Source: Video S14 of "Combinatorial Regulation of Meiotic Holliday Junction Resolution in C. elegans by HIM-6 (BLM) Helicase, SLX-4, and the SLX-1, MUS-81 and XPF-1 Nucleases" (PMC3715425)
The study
The authors use genetics and microscopy in the nematode C. elegans to ask which nucleases, together with the HIM-6 (BLM) helicase and the SLX-4 scaffold protein, process meiotic recombination intermediates that link homologous chromosomes. They compare single and double mutants with wild-type.

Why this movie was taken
It is the wild-type reference for a set of live recordings of the meiotic divisions; matching movies show mutants. The embryo expresses histone H2B fused to GFP (his-11::GFP, pie-1 promoter), so bright signal reports chromatin. The embryo was dissected into isotonic medium, mounted on an agarose pad with little coverslip pressure, and imaged on a widefield DeltaVision microscope. The paper says time-lapse imaging was focused on a single plane, so chromatin may leave focus. One greyscale panel, labelled GFP-Histone; printed text gives rotation, crop and intensity scaling. Images were taken every 10 or 30 s (the clock and frame count suggest 10 s here); the clock runs from 0' 00" to about 34' 20". No scale bar is given.

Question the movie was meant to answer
How do chromosomes move and separate during meiosis I and II, and afterwards, in a wild-type embryo?

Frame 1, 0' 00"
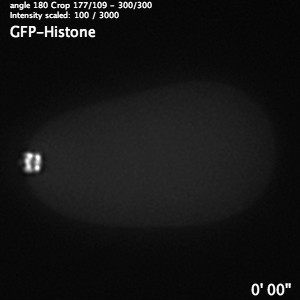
This is a newly fertilised C. elegans egg, a single cell that must finish both meiotic divisions before it can begin mitosis. Its oocyte chromosomes entered meiosis I as six bivalents, homologous pairs held together by a crossover and by sister-chromatid cohesion. Normally, separase cuts cohesin on one side of each crossover and a small, centrosome-free spindle parts the homologues; meiosis II then parts the sisters. Each division discards one set in a polar body. Separation also requires that recombination intermediates have been resolved into clean crossovers, which is what nucleases, HIM-6 and SLX-4 are thought to ensure. This wild type shows what unhindered separation looks like, against which lingering chromatin links in mutants can be judged.

The chromosomes are now probably at the start of anaphase I: H2B::GFP marks two compact, parallel sets with a narrow gap, stacked perpendicular to the cortex, so one set is already placed for expulsion. Late metaphase I, with two-lobed bivalents still joined, is hard to exclude from one frame. The meiotic end usually becomes the anterior. The dim cytoplasmic glow is probably unincorporated maternal histone. Sperm chromatin, usually near the opposite end, is not visible, probably because it lies outside the focal plane.

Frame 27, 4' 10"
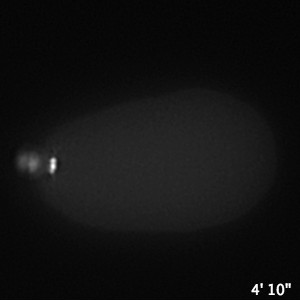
The homologues have separated in anaphase I, and one set is probably now in the first polar body. The two H2B::GFP sets stay compact and parallel while the distance between them grows roughly two and a half-fold by 3' 30", which settles the earlier doubt in favour of anaphase at the start. The pace is not constant: the sets part slowly until about 1' 30", then about twice as fast. The outer set barely moves, probably held by the cortex, so the inner set covers most of the distance. In other C. elegans studies, a phase in which the spindle shortens is followed by one in which it elongates (PMC10775986), and microtubules that assemble between the sets push them apart (PMC5684144), which would fit the faster second part.

No chromatin thread is visible between the sets, as expected if recombination links were resolved, though a thin or out-of-focus bridge could be missed. The inner set drops out of focus at 3' 40"; from 3' 50" it is sharp again, and the outer one is a blur beyond the cytoplasm's edge. The two sets therefore probably lie at different depths as the polar body forms; without a membrane marker, its closure is unproven. The retained set remains compact, so its sisters are presumably still joined for meiosis II.

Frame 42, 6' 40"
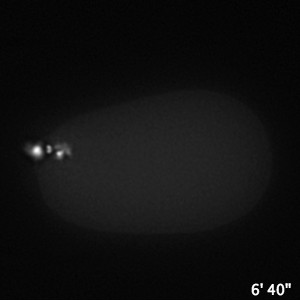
The egg is now between its two divisions. The chromosomes it kept are loosening from their compact anaphase I set, probably as the old spindle disassembles and a second one gathers them (prometaphase II). The retained H2B::GFP mass becomes a bent cluster by 5' 30", then separate bodies by 6' 10". Because they are scattered and not in two parallel sets, anaphase II is unlikely. Six chromosomes are expected, but a single plane cannot give a reliable count. A small two-lobed body near the cortex could be one chromosome with its sisters still joined, though it might instead be two neighbours.

A compact chromatin mass just outside the cytoplasm is sharp again from 6' 10", which supports polar body extrusion and the earlier reading that it had only left focus. Between 4' 30" and 5' 00" focus shifts leave a single blurred cluster, so its apparent move toward the cortex is not secure evidence of migration. The chromosomes disperse as distinct bodies with no obvious thread to the polar body, consistent with resolved homologue links.

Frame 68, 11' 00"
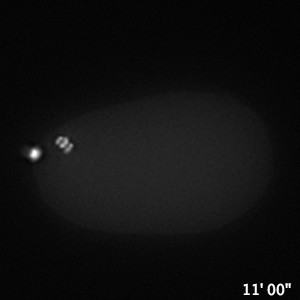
The chromosomes kept after meiosis I have been gathered into a second spindle, and the egg is probably now in metaphase II. The loose H2B::GFP bodies still scattered at 7' 20" are packed into one tight group by 8' 10", then stay together with only small rearrangements, which may be spindle rocking or focus drift. Capture is therefore quick, and a wait of almost three minutes follows.

By 11' 00" several two-lobed bodies lie side by side. This strengthens the earlier reading of the small two-lobed body as one chromosome, its lobes being sisters still joined by cohesin. In other C. elegans work, LAB-1 protects this cohesin during anaphase I.

If each lobe pair marks the spindle axis, the spindle lies roughly along the nearest cortex. Known worm meiotic spindles lie this way before rotating end-on for anaphase, but rotation is not yet visible. The first polar body's chromatin remains compact outside, with a clear gap and no visible thread to the egg's chromosomes.

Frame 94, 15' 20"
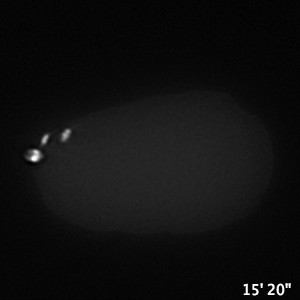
The egg has passed through anaphase II: cohesin between the sisters has presumably been cut by separase, and one chromatid set is being sent toward a second polar body. The paired H2B::GFP lobes lie along the cortex at 11' 20", are further apart by 11' 30", and form two distinct sets by 11' 50", still separated along that same cortical axis. So the ring glimpsed at 11' 40" is probably the two parting sets slightly out of focus.

The separation axis then swings through nearly a right angle within about 30 seconds, and by 12' 10" one set faces the cortex. The spindle therefore completes its rotation while the sisters are already parting. In other worm studies, rotation occurs as the spindle shortens during anaphase A, before it elongates in anaphase B (PMC10775986); cortical dynein probably turns it, though no motor is labelled.

The gap widens little until about 13' 00", then three to four times faster, nearly doubling between 12' 30" and 15' 20". The outer set stays near the cortex while the inner set moves away and swings sideways. This repeats the slow-then-fast pace of anaphase I and fits pushing by microtubules between the sets, though none are labelled. Both sets tighten into short bars with no visible bridge or laggard, as expected for cleanly resolved chromatids. The outer set now lies at the cytoplasm's edge, but closure of the second polar body cannot be seen.

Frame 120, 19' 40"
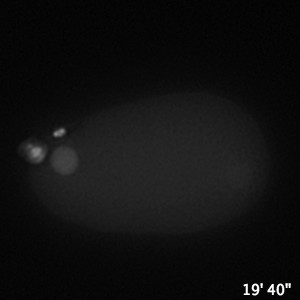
The egg has finished meiosis and is turning its retained chromatids into the maternal pronucleus. The inner H2B::GFP set is still a compact bar at 16' 00", swells and dims by 16' 50", and is a smooth, round disc by 17' 30". It then grows more slowly through 19' 40" and moves away from the nearest cortex by roughly three-quarters of its diameter. The dimming probably reflects the same histones spread through a larger volume. Falling CDK1 activity probably lets a nuclear envelope reform; nuclear import then inflates it while the chromatin decondenses, preparing for DNA replication.

The chromatids sent outward stay compact beside the cortex, so the two anaphase II products now have different fates, supporting second polar body formation. No thread joins them to the pronucleus. From about 17' 00" to 19' 30" a faint line runs from these chromatids to the first polar body, and it is lost when focus shifts at 19' 40". At 19' 00" it continues past the chromatids along the cytoplasm's edge, so it is probably part of the cell surface or eggshell layers seen edge-on, not a chromatin link, though the histone signal alone cannot prove that. A very faint glow near the opposite end at 19' 40" might be the sperm pronucleus, out of focus.

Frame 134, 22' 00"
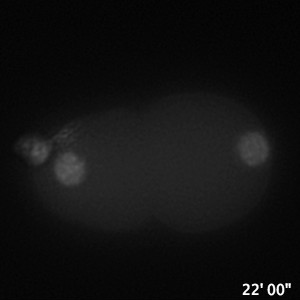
The egg has probably begun establishing its anterior–posterior axis while both pronuclei prepare for the first mitosis. The sperm pronucleus, suspected earlier, is resolved by 20' 30" as a round H2B::GFP nucleus close to the cortex opposite the polar bodies. Its sudden appearance is largely a focus shift, so the moment it formed is unknown. That site should become the posterior.

From about 20' 50" the cytoplasm's edge indents on both sides near mid-length, and this deepens through 22' 00". It is probably the pseudocleavage furrow rather than cytokinesis, because the pronuclei are still far apart. In other worm studies, cues from the sperm's centrosomes weaken posterior actomyosin, the cortex flows anteriorly, and PAR proteins segregate.

The maternal pronucleus grows slightly and moves a little inward; the paternal one slides along the cortex. Both brighten and turn granular, which suggests continued histone import and early condensation, though focus contributes. The second polar body's chromatin blurs as it leaves focus, so its fading is not evidence of decondensation.

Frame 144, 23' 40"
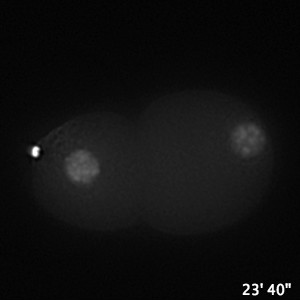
The embryo is still polarising, while its two pronuclei probably move from DNA replication into mitotic prophase. In both, the H2B::GFP texture coarsens into clumps, most distinctly in the paternal pronucleus at 23' 40". Focus alters this contrast, but clumping in both nuclei supports the earlier suggestion of condensation. In other worm studies, condensin II helps compact chromosomes inside intact pronuclei, and the round outlines here suggest the envelopes still hold.

The maternal pronucleus enlarges slightly and moves inward by less than half its diameter; the paternal one continues along the posterior cortex. Neither yet shows the rapid, dynein-driven migration known from other work. The constriction persists and its position shifts somewhat anteriorly, deepening more clearly on one side. That fits pseudocleavage carried by anterior cortical flow, although flow itself is unlabelled.

The first polar body's chromatin, blurred since about 19' 40", returns to focus as a compact, intense spot, so that blur was not decondensation. The second polar body's chromatin does not come back: only a faint mottled haze remains beside the anterior cortex where it lay, so its state is unknown. No thread joins the visible spot to the maternal pronucleus.

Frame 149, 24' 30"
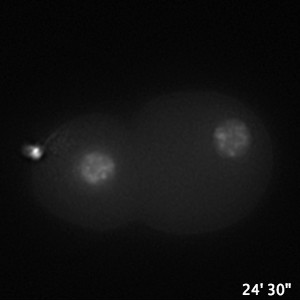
The two pronuclei have begun closing on each other. The maternal one continues its fairly steady move from the anterior, covering less than half its diameter, while the paternal one barely shifts at first, then leaves the posterior cortex after about 24' 10" and heads inward. Together they shorten the distance between them by roughly a fifth. In other worm studies, the paternal pronucleus carries the centrosomes, and dynein on the maternal envelope pulls that nucleus along their microtubules. That probably contributes here, but neither is labelled, and cytoplasmic streaming toward the posterior could also carry the maternal nucleus. Its fast final approach is not yet evident.

The H2B::GFP clumps grow more distinct in the maternal pronucleus too, some like short threads, which strengthens the prophase reading. Both outlines stay round, so the envelopes probably still hold. The pseudocleavage constriction persists with little change. Polar body chromatin alternates between compact and blurred as focus shifts, and no thread reaches the maternal pronucleus.

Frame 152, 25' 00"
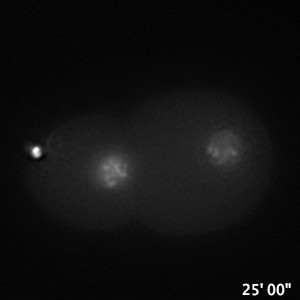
The two pronuclei are now approaching each other faster: they close nearly another fifth of their separation in 30 seconds, compared with 50 seconds for a similar share before. The maternal one advances about half its diameter, reaching the edge of the constricted region, while the paternal one moves somewhat less, inward and toward the embryo's long axis. Acceleration fits growing microtubule capture by dynein on the maternal envelope better than slow streaming alone, though neither is labelled and the very rapid final run is still not evident.

Prophase condensation also advances. Maternal H2B::GFP resolves from clumps into short, rod-like threads with darker gaps between them. Paternal clumps lie mostly along one side of that pronucleus; chromosomes may be near its envelope there, but a focus shift could hide others. The paternal outline stays round, while the maternal edge is less sharp, which is not enough to claim envelope breakdown. The pseudocleavage constriction persists, and no thread links the maternal chromatin to the polar body.

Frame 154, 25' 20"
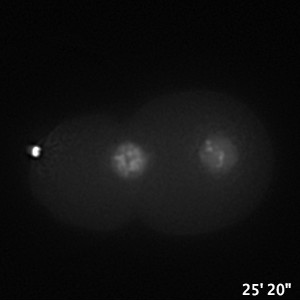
The two pronuclei keep converging, losing about another fifth of their separation, now in only 20 seconds. Most of this falls in the first 10 seconds, so it is not yet a sustained final run. The maternal pronucleus moves about half its diameter into the constricted plane, while the paternal one moves about a quarter, first inward and then sideways, bringing the pair nearly into line along the embryo's long axis. Dynein pulling on the maternal envelope, with centrosomal microtubules centring the paternal pronucleus, would probably account for these paths.

Both envelopes probably remain intact: the maternal edge is crisp again by 25' 10", so its earlier softness was probably focus, and a round, diffuse H2B::GFP glow still fills the paternal pronucleus around its condensing chromosomes. Its few spots and a short rod are rearranged in each frame, so the earlier one-sided clustering was not a stable arrangement; nuclear rotation or focus could explain this. Maternal chromosomes remain thick, rod-like threads, consistent with continuing prophase. The pseudocleavage constriction has not clearly relaxed.

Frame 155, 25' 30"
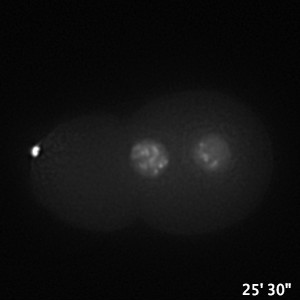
The maternal pronucleus has probably begun its fast final run. It covers about half its diameter in 10 seconds, roughly what it took 20 seconds to do before, and passes through the constricted plane to about mid-embryo. The paternal pronucleus moves inward only about a third as far. Together they lose nearly 30% of their separation, and the clear cytoplasm between them is about halved.

This lopsided acceleration is what dynein on the maternal envelope would produce while walking toward centrosomes held at the paternal pronucleus: the nearer it gets, the more microtubules it can probably capture. Slow streaming alone would hardly explain such a burst, though no motor or microtubule is labelled.

Both pronuclei stay round during this movement, so their envelopes probably remain intact, as pulling on a nucleus requires. Maternal H2B::GFP remains in thick prophase threads. The paternal spots are rearranged again, lying mostly toward the maternal side, but focus or nuclear rotation could explain that. The pseudocleavage constriction persists.

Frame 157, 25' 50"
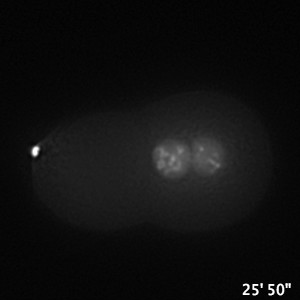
The two pronuclei have met, bringing the maternal and paternal genomes together in the posterior half of the embryo, about two-thirds of the way from the polar-body end. The maternal pronucleus made most of the journey, moving about a third of its diameter in each 10 seconds. That is somewhat slower than its last burst, so the run was fast but did not keep accelerating. The paternal one shifted only slightly inward and wobbled sideways, probably tugged by its own centrosomal microtubules. The unequal travel still fits dynein drawing the maternal envelope to centrosomes held at the paternal pronucleus.

By 25' 50" a thin dark seam separates the two H2B::GFP discs. Each keeps its rounded outline and its own prophase chromosomes, so they abut without fusing and the envelopes probably persist. In other worm studies, the joined pair next moves to the centre and rotates.

The pseudocleavage constriction is now relaxing: one side has nearly smoothed out and the other is shallower. This fits waning anterior cortical contractility as polarity establishment ends, and supports the earlier reading that it was not cytokinesis.

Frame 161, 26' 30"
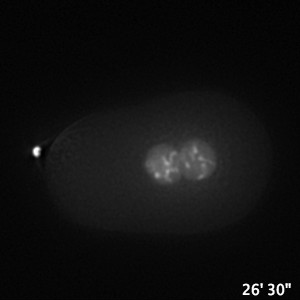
The joined pronuclei have begun moving back toward the embryo's centre, where the first spindle normally forms. After a small posterior shift by 26' 00", they travel anteriorly together, by about 0.4 of a pronuclear diameter by 26' 30". This is probably centration, with dynein pulling the centrosomes by their microtubules. The line joining the pronuclei tilts back and forth without net turning, so rotation is not yet established. Their centres come slightly closer and the seam narrows, but the two outlines and chromosome groups remain separate.

Prophase condensation continues: H2B::GFP marks more distinct rods in both pronuclei, while a diffuse glow still fills each round outline, suggesting the envelopes still hold.

The pseudocleavage constriction has now smoothed away completely, confirming that it was not cytokinesis. The anterior cytoplasm has also drawn back from the compact first polar body, probably as the cell rounds and cortical tension redistributes. Two very faint lines fan from that body to the flanks of the cell. In other worm work, the first polar body lies in the matrix outside the permeability barrier (PMC5603424), so they are probably an eggshell layer and not chromatin; none leads to the pronuclei.

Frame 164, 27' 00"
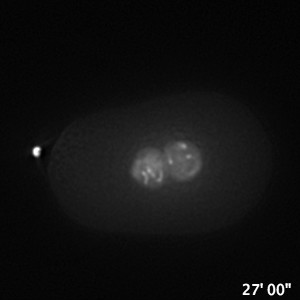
The joined pronuclei are still centring, at about the same overall pace as before but unevenly. The pair moves anteriorly by about 0.4 of a pronuclear diameter in 30 seconds, half of it in the last 10 seconds, and its midpoint is now only slightly posterior of mid-embryo. Dynein pulling along astral microtubules, anchored in the cytoplasm or at the cortex, probably drives this; neither is labelled. The line joining the pronuclei tilts further from the long axis until 26' 50", then partly swings back, so this is still rocking, not established rotation.

Prophase continues without mixing of the genomes. Maternal H2B::GFP resolves into smooth, curved rods, consistent with condensed individual chromosomes. Paternal chromatin now appears as a few spots and a faint arc near the rim, suggesting chromosomes close to the envelope, though others may be out of focus. Both nuclei keep a diffuse glow, a rounded outline and a seam between them, so envelope breakdown is not yet evident.

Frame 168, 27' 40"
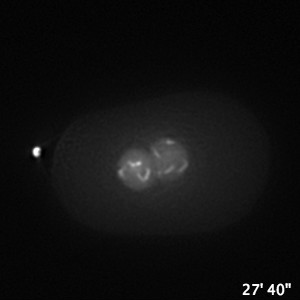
The joined pronuclei have reached the middle of the embryo and are still edging anteriorly, but centration is slowing and remains uneven. The pair moves about 0.4 of a pronuclear diameter in 40 seconds, mostly in two bursts, leaving its midpoint slightly anterior of mid-embryo. Dynein pulls toward the two ends are probably approaching balance. The pair's tilt still swings back and forth, but its average has crept from about 10° to nearly 20° off the long axis since the first half-minute after meeting. This may be a slow, early part of rotation, far short of the quarter turn that normally brings the centrosomes onto the axis.

Condensation in both pronuclei is now far advanced: H2B::GFP resolves into short, well-separated rods, including a sharply bent, V-shaped body in the maternal pronucleus that could be one folded chromosome or two neighbours. Several paternal rods lie along the rim, some recurring between frames, which strengthens the idea that chromosomes sit near the envelope. In other worm studies, prophase chromosomes associate with the envelope. The persistent diffuse nuclear glow and two rounded outlines suggest that envelope breakdown has not begun, and the parental chromosomes remain separate.

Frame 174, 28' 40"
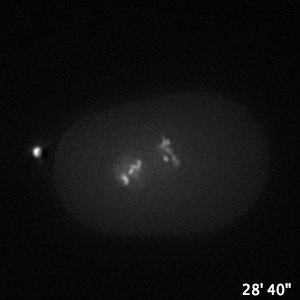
The embryo is entering prometaphase: both pronuclei are losing their permeability barrier, so spindle microtubules can probably reach the chromosomes. Until about 28' 10" the diffuse glow of unbound H2B::GFP fills two round nuclei, with a first slight loss on the paternal side. It then fades quickly: roughly half remains in both by 28' 30", and by 28' 40" less than half on the maternal side and a little over a third on the paternal side. The chromosomes stay sharp, so focus loss or bleaching is a poor explanation; the soluble histone is leaking into the cytoplasm. Mitotic kinases probably open nuclear pores and loosen the lamina. In other worm studies, breakdown starts near the centrosomes and between the two pronuclei (PMC7544505); envelope remnants are not visible here.

As the glow fades, the scattered rods of each genome draw into a tight, elongated group, faster than during prophase, probably through microtubule capture. The two groups remain separate, with no shared metaphase plate yet. Centration has nearly stopped, and the line joining the genomes is still only about 25° to 30° off the long axis, so rotation was not completed before breakdown; the spindle may have to finish aligning as it assembles.

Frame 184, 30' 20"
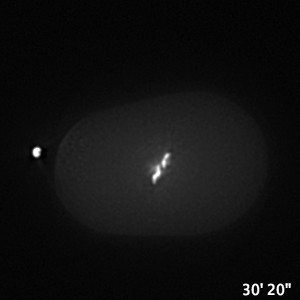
The embryo is assembling its first mitotic spindle, and the two parental genomes now line up on one metaphase-like plate. The maternal and paternal H2B::GFP groups stay well apart until about 29' 10", close rapidly by 29' 50", then more slowly. Meanwhile, loose rods pack into narrow bars, probably because kinetochore microtubules from both poles balance their pulls. A slender paternal rod projects from its group until 29' 50", but not at 30' 00", so it was probably a late-congressing chromosome.

A small step still divides the plate, so the genomes share it side by side with little visible mixing, as known for the first worm division. The faint maternal halo is gone, supporting barrier loss.

The plate now lies steeply across the long axis. If the spindle is perpendicular to it, its poles are within about 30° of that axis, suggesting that the delayed rotation is now largely made up. From 29' 50" the plate also shifts posteriorly to about mid-embryo. The sisters have not visibly separated, so anaphase has not begun.

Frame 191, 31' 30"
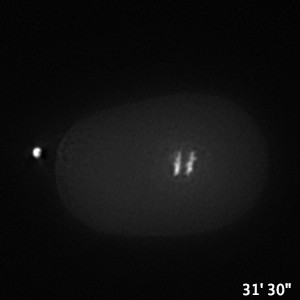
The embryo has entered anaphase of its first mitosis. H2B::GFP still marks one slightly broadened plate at 31' 10", but two parallel bars by 31' 20", so the sisters parted almost together. Separase has presumably cut the remaining cohesin once the spindle checkpoint was satisfied. The bars stay flat, as expected for worm chromosomes, whose holocentric kinetochores attach along their length. The gap then widens by nearly half in 10 seconds, with no visible bridge or laggard.

The plate was already moving posteriorly before separation, at a fairly steady pace, from mid-embryo to nearly 60% of its length. Afterwards the posterior set makes most of the movement. In other worm studies, PAR polarity concentrates GPR-1/2 and LIN-5 activity posteriorly, so cortical dynein pulls harder there. That probably displaces this spindle and prepares an unequal division.

The plate also turned, leaving the inferred spindle within about 10° of the long axis, so alignment is nearly complete. No cleavage furrow is visible yet.

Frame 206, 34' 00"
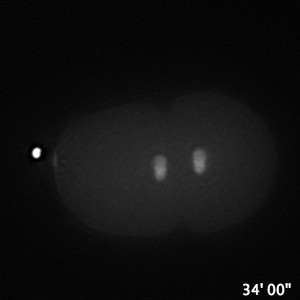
The embryo is completing its first mitosis: anaphase has passed into telophase and the cell has begun dividing. The distance between the sister sets roughly triples, fastest at the start and slowing to less than half that rate by 32' 20". In other worm studies, cortical dynein pulling on the spindle poles drives most of this elongation. The earlier posterior bias does not last: the anterior set now travels about twice as far, and the posterior set makes little net progress after 32' 20". Until about 32' 40" the line joining the sets also rocks by up to about 16° between frames, with the posterior set swinging more from side to side. Known worm spindles oscillate transversely in anaphase because the posterior cortex pulls harder (PMC13277819), though images every 10 seconds undersample this.

The bars shorten and thicken by 32' 50", then swell, dim and smooth into ovals by 34' 00", much as the maternal pronucleus did, so nuclear envelopes are probably reforming around decondensing chromatin. No bridge or laggard is visible.

From about 32' 20" the cortex indents between the sets on both sides, probably as spindle-directed RhoA builds an actomyosin ring. With chromatids already apart, this is cytokinesis, unlike pseudocleavage. The furrow narrows the cell by only about 7% by 33' 00" and then hardly advances through 34' 00". It lies slightly posterior of mid-embryo, forecasting a larger anterior cell.

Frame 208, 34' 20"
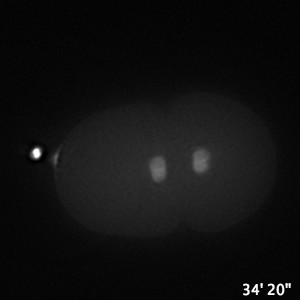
The embryo is rebuilding a nucleus on each side of an unfinished cleavage furrow. In 20 seconds both H2B::GFP masses widen by about 30% along the division axis, barely change in length and dim evenly. Nuclear import behind reforming envelopes is probably spreading the decondensing chromatin through a larger volume. Faint seams and a notch in the posterior nucleus make both look lobed; the maternal and paternal chromosomes, side by side on the metaphase plate, may still occupy separate halves, but uneven expansion could look the same.

The nuclei move apart by nearly another tenth, somewhat faster than in the preceding half-minute, so their separation has not ended; nuclear swelling may add to it. The furrow does not narrow measurably in this interval and remains shallow, so the recording ends before two cells are separated. No chromatin bridge links the nuclei.

A faint wedge brightens at the anterior cortex as focus shifts. It may be the second polar body, which usually stays inside the permeability barrier next to the embryo (PMC5603424), making the compact spot outside probably the first.

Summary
A fertilised egg completes two unequal meiotic divisions, then combines two parental genomes in one mitosis. H2B::GFP shows homologues separating from 0' 00" to about 3' 30". The retained chromosomes regroup by 8' 10" and wait about three minutes, then sisters part between about 11' 30" and 11' 50" while the spindle turns end-on to the cortex by 12' 10". One set goes outward; the other becomes the round maternal pronucleus by 17' 30". Separase cutting cohesin in two steps probably underlies both separations.

The sperm pronucleus is resolved by 20' 30", and pseudocleavage, probably driven by polarising actomyosin, runs from about 20' 50" until it smooths away by 26' 30". The pronuclei condense their chromosomes, meet at 25' 50" and move to the centre together, probably pulled by dynein. Their permeability barriers fail from about 28' 10", and both genomes share one plate by 30' 20". Sisters separate by 31' 20", the sets rock from side to side as they part, a furrow begins near 32' 20" but stays shallow, and nuclei are re-forming at 34' 20", before division is finished.

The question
The movie answers it clearly for the overall sequence, but only partly for fine detail. In both meiotic divisions, compact parallel sets part slowly for about a minute and then at least twice as fast, with the inner set covering most of the distance (0' 00" to 3' 30"; 11' 50" to 15' 20"). This fits a shortening phase followed by elongation, as in other worm studies (PMC10775986). In meiosis II the separation axis swings nearly a right angle after the sisters have begun to part (11' 50" to 12' 10"). No bridge or laggard is visible there or in mitotic anaphase (31' 20" to 34' 20"), as expected if recombination links were resolved. The matching slx-1; xpf-1 recording, displayed more brightly, shows a small chromatin body between its anaphase II sets, so a similar body in focus would probably have been noticed here. A single plane could still miss thin or out-of-focus threads, so complete absence is unproven. A faint line between the two polar bodies (about 17' 00" to 19' 30") follows the cell's edge and is probably a surface layer, not chromatin. Focus obscures 4' 10" to 5' 00". This is one embryo, so normal variation is unknown.

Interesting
1. The paternal pronucleus seems to lose its soluble histone slightly before the maternal one (28' 10" to 28' 40"), by less than one frame interval. Breakdown is known to start near the centrosomes and between the pronuclei (PMC7544505), which would not clearly favour either. Confidence is low because focus contributes; z-stacks with nuclear-pore and lamin markers would test it.

2. The joined pronuclei enter prometaphase still oblique, yet the inferred spindle aligns within about 10° of the long axis by 31' 30". Late forces may rescue incomplete rotation. In other recordings wild-type spindles usually start within about 10° of the axis (9.1 ± 6.2°, PMC13277819), so this embryo, at about 30° when its plate forms (30' 20"), looks late. I am fairly confident of the late alignment, less so of the cause, since coverslip pressure could delay rotation. Labelled centrosomes and partial GPR-1/2 depletion would test it.

3. The telophase nuclei look lobed (34' 20"), following the unmixed parental groups on the plate (30' 20"). The genomes may stay in separate halves for a time. In wild type they end up inside a single nucleus in each daughter cell (PMC7544505), so two separate nuclei are not expected. Confidence is low to moderate; photoconverting the histone in one pronucleus, or parent-specific DNA FISH, would test it.

